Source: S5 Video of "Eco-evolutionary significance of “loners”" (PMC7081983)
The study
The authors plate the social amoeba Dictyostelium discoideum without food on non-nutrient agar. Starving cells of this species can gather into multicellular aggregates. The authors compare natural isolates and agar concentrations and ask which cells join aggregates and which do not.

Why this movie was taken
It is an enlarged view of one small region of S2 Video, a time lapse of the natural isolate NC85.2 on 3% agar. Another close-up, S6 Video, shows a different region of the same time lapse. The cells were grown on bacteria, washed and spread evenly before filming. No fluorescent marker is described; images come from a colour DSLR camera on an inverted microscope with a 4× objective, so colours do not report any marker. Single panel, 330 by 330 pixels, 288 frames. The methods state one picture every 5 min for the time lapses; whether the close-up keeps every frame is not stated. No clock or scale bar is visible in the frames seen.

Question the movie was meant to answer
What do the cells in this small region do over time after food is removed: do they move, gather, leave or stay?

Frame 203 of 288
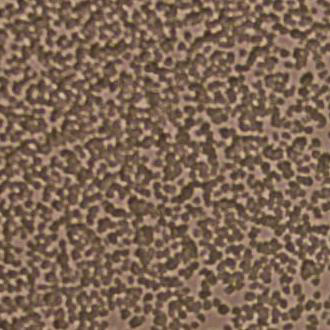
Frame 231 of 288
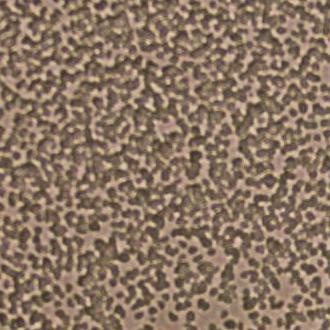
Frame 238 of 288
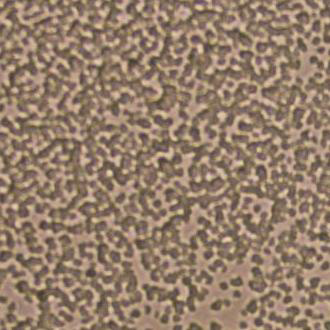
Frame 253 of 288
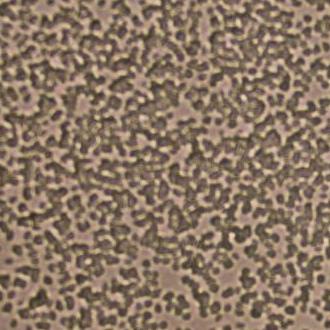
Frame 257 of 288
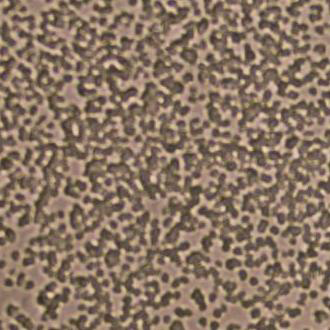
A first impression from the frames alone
A dense population is left unaggregated between active centres. Seen: at the last frame a closely packed carpet still covers about half the agar, with no mound or stream, while aggregates in the wider time lapse lie about 260-300 µm away. Known: loners occur after Dictyostelium aggregation. Inference: here non-joining looks regional, a stranded territory, rather than only scattered individuals. Low density alone is an unlikely cause, because cover here was similar to the region that did aggregate (notes). Distance between basins, stiff 3% agar, slowing or poor response could cause it.

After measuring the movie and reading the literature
Crowded amoebae left outside all the mounds
In this starving slime-mould culture, one crowded patch of cells lying between several gathering points mostly stayed put until the 24-hour film ended, losing about a fifth of its counted cells; the paper already describes and measures this pattern.

What cannot be tested here comes first. Nothing in these films shows whether the leftover cells could still aggregate, or why they did not; that needs a cAMP challenge, replating or longer filming. The one field-wide test of a motility cause came out against it.

When food runs out, most Dictyostelium cells crawl into mounds and some do not. In this one patch, blob counts fall only from about 834 to 687 between frames 180 and 281 and cover ends near one half. The companion region S6, on the same plate and matched in early cover and count, falls from 0.63 to 0.10 cover by frame 240, so the measurement detects clearing. The contrast between the patch centre and its lower margin is small.

Placed inside S2 Video, S5 lies 0.27-0.50 mm from the nearest eventual aggregate and S6 0.07-0.43 mm, so the two overlap. Late in the film the far ring is denser than the near ring at 6 of 6 measurable centres (frames 276-288); at frames 242-251 and 255-263 it is 5 of 6, and 4 of 6 at one threshold. Distance keeps a positive link after early cover is removed, but its size varies from 0.19 to 0.69. Early cover does not predict leftovers positively. The first reader was therefore right that non-joining is regional and that low density is an unlikely cause. "Stranded" is less secure: a nearby centre was still streaming around frames 245-260, and the patch was still losing cells when filming stopped.

The paper already reports this. Its caption names S5 as the high-loner region, its text says loners are denser at territory borders, and S1 Fig measures coverage against distance in every territory of S2 Video. S2 Fig maps large dense patches, Fig 1 and S3 Fig show the agar effect and the density plateau, and Fig 2 gives a model in which distant cells lose quorum. Earlier work found non-aggregating cells alive, motile and able to aggregate later after refeeding.

One side result: S5 slows from about frame 150 while S6 keeps rearranging. With one patch of each kind and a negative, if weak, field-wide test, it stays a lead.

S4 also ends with dense areas away from mounds, by eye; S1 and S3 on 2% agar end mostly sparse. Conclusion: confirmed for this patch, and in the source paper.

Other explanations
1. Not yet recruited rather than permanently out. For: a centre at S2 (134,204), 0.43 mm from the S5 middle, was a spot at frame 220 and a streaming mound by 245-260; S5 was still losing blobs at the end. Against: only about 18% lost in 8 h and no mound inside. Likelihood 40%; compatible with the main reading.

2. Low local density. Against: S5 and S6 equal before aggregation; early cover does not positively predict late cover. 5%.

3. Slowing or jamming stranded the cells. For: frame-to-frame correlation in S5 rises from -0.1 (frames 111-130) to 0.28-0.42 (161-190) and 0.67 (from 271); S6 is -0.01 to 0.05 in 161-190, at three filter widths. Against: across S2, slowing at frames 160-175 had partial rho -0.01 with late cover given distance; 0.14 at 175-190. S6 tiles nearest its centre also reach 0.2-0.4. S2 is compressed and separates S5 from S6 poorly (0.29 v 0.22), so this is a weak negative. 10%.

4. Dead or incompetent cells. Cells still change position between frames; competence untested. 5%.

5. Imaging artefact: no support in checks. Under 3%.

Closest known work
Nearest: PMC7081983 (source, opened): same movie and pattern, quantified against distance. Left over here: only the S5/S6 match in early density and the S5 motility trace.
PMC4184345 (opened): up to 15% of AX3 cells do not aggregate; alive, motile, and not stably unable to aggregate (they do so after refeeding and renewed starvation). There they are intermixed cells rather than a regional carpet.
PMC3207821 (opened): growing cells move less at high density through a secreted factor; not starved leftovers.
PMC6408547 (abstract only): model of centres arising in denser areas; about centre position.

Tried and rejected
S6 template match failed at frames 205 and 240; clear at 9, weak at 215 in the same place.
S2 cover as an absolute time course: rejected, since it rises from 0.234 to 0.370 between frames 250 and 280 while S6 counts barely change. Rankings within a window only.
S4 cover in the same proxy climbs throughout, so only its visible final pattern is used.
Slowing as a field-wide predictor: not supported.
A simple monotonic rise with distance: not exact; late cover is 0.19 at 0.1-0.2 mm and 0.13 at 0.2-0.3 mm before rising.

